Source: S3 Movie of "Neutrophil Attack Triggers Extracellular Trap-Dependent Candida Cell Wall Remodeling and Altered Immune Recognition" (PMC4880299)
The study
The authors incubate hyphae of the fungal pathogen Candida albicans with mouse neutrophils in vitro, and also infect mice, to ask whether and how contact with immune cells affects the fungal cell wall and its recognition by the immune system.

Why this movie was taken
It is part of the basic description of what happens to cell wall protein when neutrophils meet hyphae. The fungus carries Hwp1-GFP, a fusion protein present in the hyphal cell wall (green). The hyphae were also labelled on their surface with streptavidin-Alexa 647, but that far-red channel is not shown here. Neutrophils, purified from mouse bone marrow, carry no described fluorescent label and are seen by transmitted light (DIC, grey). Single panel, green and DIC overlaid; live fungus in an imaging dish at 37°C. One frame per minute, 18 frames, binned 2x2; no clock or scale bar is visible in the frames supplied. One of 33 such timelapses.

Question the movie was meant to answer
Does the Hwp1-GFP signal in the hyphal wall change when a neutrophil attaches, and if so, where and how soon?

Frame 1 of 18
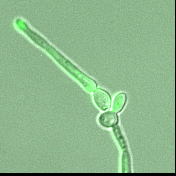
Candida albicans grows here as hyphae, which extend at their tips as secretory vesicles deliver new membrane and wall material. From other work, an outer mannoprotein layer covers the wall's inner β-glucan and chitin and limits their recognition by immune receptors such as Dectin-1. Hwp1 is one of these outer proteins, a hypha-associated adhesin; such wall proteins are held by a truncated GPI anchor on β-glucan (PMC3531521), so Hwp1-GFP reports where this protein sits. Neutrophils attack hyphae, which are often too long to engulf, with oxidants, granule proteins and DNA traps. The experiment asks whether their attachment alters the wall, and whether any change is local or spreads along the filament.

No neutrophil is in view yet, so this is the pre-contact baseline. A long hypha projects from an oval cell within a small cluster, and a second filament leaves the round cell beside it. Hwp1-GFP outlines the wall: it runs along both flanks of the shaft and rims the small oval cell rather than filling it. It is strongest in a collar just behind the hypha's tip and in a band at the narrow base, probably around a septum. The basal half of the shaft is well labelled, the stretch behind the collar is weakest, and the round cell, probably the original yeast, is low.

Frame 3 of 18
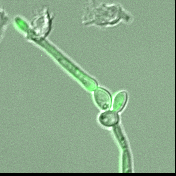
A neutrophil has now made contact with the hypha, gripping it just behind the Hwp1-rich apex. Ruffled membrane from its body reaches across the filament, probably an actin-driven lamella starting to spread around a target too long to swallow. In other work, neutrophils can bind fungal β-glucan through the integrin CR3 and through Dectin-1, with relative roles that differ between mouse and human cells (PMC5027203), and Fc receptors join in if the surface is opsonised. Which receptor acts here is not shown.

Contact formed within the last minute, and a second, elongated, ruffled neutrophil lies nearby with a third at the edge of view. They may have crawled in or settled from suspension; one-minute sampling cannot tell.

Hwp1-GFP keeps its pattern, strong at the apex and base, intermediate along the basal shaft and weakest behind the apex. It has dimmed by about 15%, but equally on wall that nothing touches and together with the background, so this is illumination or bleaching rather than protein loss. The shaft at the contact still carries its weak signal. The tip shows no clear extension.

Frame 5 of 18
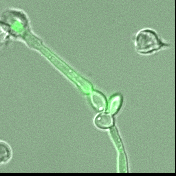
Neutrophils have shifted from gripping the flank to enclosing the hyphal tip. A minute earlier, one lay stretched along the shaft just behind the apex while another touched the tip. Now a rounded body surrounds the Hwp1-rich apex, and a thin, uneven sleeve of what is probably its membrane runs back along the shaft, with a second ruffled cell pressed against the same end. This resembles a phagocytic cup, which actin polymerisation would push along the filament as receptors engage fresh wall. One-minute sampling cannot show which neutrophil took the tip, or whether the cup has sealed. The free neutrophil's rounded body and narrow tail suggest an actively crawling cell.

Hwp1-GFP remains bright at the enclosed apex, so this contact has not visibly stripped it within a minute or two. The patch looks more compact, and the shaft brighter and more even, but a focus shift reversed contrast throughout the fungus, so neither is evidence of redistribution. The whole fungus moved slightly together, through drift or neutrophil pulling.

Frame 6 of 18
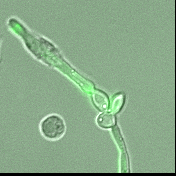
The attached neutrophil has flattened into a thin spindle around the shaft behind the apex, and the distal wall has begun to lose Hwp1-GFP. In the last minute, after allowing for dimming of untouched cells, signal fell by about a third at the apex and on the distal shaft, and by about a fifth further back under the spindle. The shaft nearer the base, the basal band and the untouched oval cell did not share this drop, and the focus change came a minute earlier, so neither bleaching nor focus explains it. The loss sits where neutrophils enclosed the tip a minute ago and lie now, within about three minutes of first contact. Proteases or oxidants confined against the wall could cut or quench the fusion, or the moving cell could pull protein off; the movie does not separate these.

The tip is bare again, which favours spreading along the hypha over swallowing it end-on, so my earlier phagocytic cup had not sealed or was an overlapping cell. The rounded body either left or flowed into this sleeve.

Nearby, the tailed neutrophil has left view and a round, unpolarised one has appeared, perhaps drifting rather than crawling.

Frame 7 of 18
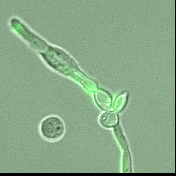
The attached neutrophil is crawling along the hypha toward its base, and Hwp1-GFP loss follows it. In one minute its thickened body has moved by most of the width of the round neutrophil nearby, well beyond the slight drift of the whole fungus. This probably needs actin-driven advance at the basal end while adhesions release at the distal end. A thin margin tapers toward the base, while the other end stops abruptly.

The shaft it has vacated gives the first clear look at recently contacted wall, which keeps only about half of its pre-contact Hwp1-GFP after general dimming is allowed for. The signal has not returned on release, which argues against simple masking by the overlying cell. Under the body, the distal half is down to about 40% and the basal half to about 70%, while wall just reached by the thin margin is still near normal. This gradient fits a loss that takes a minute or two to develop after coverage. The apex, now bare, holds at a little under 60%, and the uncovered base is unchanged, so the effect is local to contact.

The tip shows no clear extension. The nearby neutrophil remains round and nearly stationary, without visible polarisation toward the fungus.

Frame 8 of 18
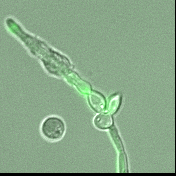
The attached neutrophil has reversed its spreading along the hypha. The thin margin that reached toward the base has withdrawn, leaving a blunt, ruffled basal edge, while a new tapered margin extends over the shaft toward the tip, re-covering wall vacated a minute ago. Its thickest part barely moved relative to the fungus, so the cell has mainly switched its leading end, probably by shifting actin assembly distally while the basal end contracts. My earlier reading of crawling toward the base was not a sustained journey; back-and-forth probing fits better.

Hwp1-GFP loss keeps deepening where the body sits. Relative to untouched cells, the mid-shaft under it is down to about a quarter of its starting signal, from 40% a minute ago, and the edge of loss has moved further toward the base. Shaft the basal margin only briefly touched keeps more than four-fifths of its signal, so duration or closeness of contact seems to matter. The bare apex has stopped falling, and the shaft beside the basal band is unchanged.

The whole fungus shifted sideways while the round neutrophil stayed nearly still, so simple stage drift is unlikely. The attached cell may be tugging a loosely held fungus, although flow is possible.

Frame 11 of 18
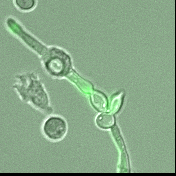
The attached neutrophil has stopped spreading and gathered itself into a compact body around the mid-shaft. Its tapered margin toward the tip retracted mostly within a minute, and the body has since held its place, so the probing has given way to a stable grip, probably by actomyosin contraction around a firm adhesion. A large, round, clear compartment appeared in the same minute and persists. It may be a fluid-filled vacuole, a bulge of the cell, or the ring-shaped or swelling nucleus; without a membrane or DNA label, I cannot call it a phagosome or the start of a DNA trap.

Retraction exposes distal wall covered minutes ago, and it has lost most of its Hwp1-GFP: about a quarter to a third of the starting signal remains there, and about a fifth under the body. The boundary has stopped at the neutrophil's basal edge, about one round-neutrophil width from the basal band. Beyond it, signal is essentially unchanged apart from general dimming. The halt suggests that the loss does not spread far beyond the contact. The apex has held near 55% since it was bared.

A polarised neutrophil has arrived, its ruffled front facing away from the hypha, so it is not evidently homing in. The small oval cell, untouched, has formed a narrow projection, probably a germ tube.

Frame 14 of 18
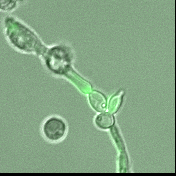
A second neutrophil has seized the distal shaft and, within two minutes of first being seen attached, spread from a rounded, necked body into a spindle reaching the Hwp1-rich tip. It is probably the polarised cell seen nearby, which vanished as this one appeared. If so, it turned and bound within a minute, so I was wrong to read its outward-facing front as lack of interest. Signals from the fungus or from the first neutrophil could have drawn it, but chance contact is possible. The round neighbour still shows no polarisation.

The first neutrophil keeps its mid-shaft grip, but its clear compartment has lost its sharp outline in the last minute. It may have collapsed, reshaped or left focus.

The apex has begun a second step of Hwp1-GFP loss. It held near 55% of its starting signal while bare, and over the two minutes in which the new cell reached it has dropped to about 40%, after allowing for dimming of untouched cells. Its patchy look may owe something to the overlying cell, but the fall matches this second contact. The shaft under and between the two cells is now almost without signal, at a tenth or less. The basal segment, never covered by a cell body, keeps its share.

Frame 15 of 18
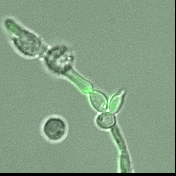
The second neutrophil has let go of the apex and drawn up along the shaft into a compact oval near the first. Its spread to the tip lasted only about a minute, so it is probing as the first did, likely by local actin extension followed by myosin-driven retraction. The first neutrophil holds its place but is reorganising: its rounded outline has become lobed and notched on one side, with a granular, refractile interior. Ruffling or granule rearrangement could do this; early membrane breakdown or trap release is possible, but not shown.

The bared apex still carries some Hwp1-GFP, now in a smooth band, so its patchy look a minute ago was mostly the overlying neutrophil. The dimming is real, however. The whole image fell in this frame, but measured against the untouched cells the apex is down to about a third of its starting level, from just over half before the second neutrophil came. A brief contact was therefore enough for further loss, and uncovering did not restore the signal.

The shaft between the apex and the first neutrophil's basal edge is close to background, whereas the basal segment just beyond that edge keeps its signal. This sharp step makes general bleaching an unlikely cause.

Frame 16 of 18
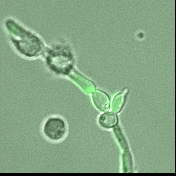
The first neutrophil keeps remodelling without letting go of the mid-shaft. Its notch has given way to a broad, clear central zone ringed by dark, granular cytoplasm, with a thin, fuzzy veil along one outer flank. The veil is probably a ruffle or bleb, and the clear zone a vacuole or the nucleus in a new focal plane. Early membrane failure remains possible, but no spreading cloud suggests trap release. The second neutrophil stays compact beside it, leaving the apex uncovered.

Hwp1-GFP loss has levelled off. The basal segment looks slightly brighter, but so do the background and untouched cells; relative to them it is steady, the apical band stays a little below a third, and the shaft where the neutrophils worked stays near background. The bare tip shows no recovery, so new secretion has not visibly replaced the lost protein, and reversible quenching inside a tight contact becomes less likely.

The fungus shifted again while the round neutrophil stayed still, more at its base than at its tip. This slight pivot revives tugging as an explanation, though flow could also swing a loosely held filament.

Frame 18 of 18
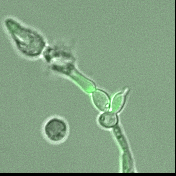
The first neutrophil is losing its cohesive shape while still stuck to the mid-shaft. Its dark ring of cytoplasm has broken into separate clumps over two minutes, and a faint, fuzzy fringe now extends from both flanks. This strengthens membrane breakdown, possibly with trap release, over my earlier ruffle or bleb. In other work traps can be released to C. albicans within minutes (PMC5027203), but a DNA or membrane-integrity dye would be needed to tell here. The clear zone has narrowed into line with the filament, so it may be the hypha seen through a thinning cell rather than a vacuole or nucleus.

The second neutrophil keeps a smooth, intact outline and is re-extending along one flank toward the apex, again probing. The round neighbour stays unpolarised.

After about fifteen minutes the hypha is split into two zones. Relative to untouched cells, Hwp1-GFP is below a tenth of its starting level along most of the attacked shaft and about a quarter at the apex, but undiminished in the basal segment next to the first neutrophil. Most of this loss came before that cell began to break up, so its breakdown did not start it. The untouched oval cell keeps its signal and its projection has lengthened, so nearby fungus goes on growing.

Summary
Candida hyphae carry Hwp1 in their outer wall, which in other work helps shield β-glucan from immune receptors. At 0 min Hwp1-GFP outlined the long hypha, brightest just behind the tip and at the base. A neutrophil gripped the shaft behind the apex by 2 min, neutrophils enclosed the tip at 4 min, and by 5 min a thin sleeve lay around the shaft and Hwp1-GFP had begun to fall there. The sleeve moved toward the base, reversed at 7 min and held the mid-shaft by 10 min, behaviour that probably needs actin and integrins; the loss followed it and stopped at its basal edge. A second neutrophil attached at about 11 min and reached the tip at 13 min, when the apex faded further. The first then became notched, and by 17 min had broken into clumps with a fuzzy fringe, suggesting damage or trap release.

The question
Yes: Hwp1-GFP is lost quickly and locally where neutrophils attach. Untouched parts of the fungus dimmed to about 60% over the movie, so I compare with them. Nothing was lost at 4 min. At 5 min the apex and distal shaft were down by about a third. The edge of loss then moved toward the base and halted by 9 min, about one round-neutrophil width from the basal band. By 14 min most of the attacked shaft was near background, while the basal segment beyond the cell's edge kept all its relative signal to the end. The apex fell in two steps, to just under 60% after the first contact and to about a quarter after the second. Wall that was uncovered did not recover, which argues against masking or brief quenching. I saw no clustering or transfer of signal. Cutting by proteases, oxidant damage to GFP and mechanical stripping remain possible. In the study's companion movies a different surface label, streptavidin-Alexa 647, is also lost under attached neutrophils within minutes, even on UV-inactivated fungus, so damage peculiar to GFP or a fungal response is unlikely to be the whole cause.

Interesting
1. The small oval cell, untouched and still labelled around its rim, puts out a narrow projection during the attack: pointed by frame 6, drawn out by frame 15 and longer in frame 18. It is probably a new germ tube, showing that this cell remains able to grow; moderately sure. Longer imaging with a membrane dye and neutrophil-free controls would test this.

2. The attacked hypha shows no convincing tip growth. The Hwp1-bright collar sits further behind the visible tip after frame 5, but this gap appears with a focus change and then stays constant for 12 min. The attack may have arrested the tip, or tilt hides slow growth; fairly unsure. Pulse-labelling old wall and taking z-stacks would distinguish these.

3. Loss begins about ten minutes before the first neutrophil visibly loses cohesion, and the intact second cell is followed by more loss at the apex. Visible cell breakdown therefore seems unnecessary; moderately sure, although an early trap without obvious collapse would be missed. DNA and membrane-integrity dyes across many contacts, with protease, oxidase or PAD4 inhibition and DNase, could test what removes the protein.

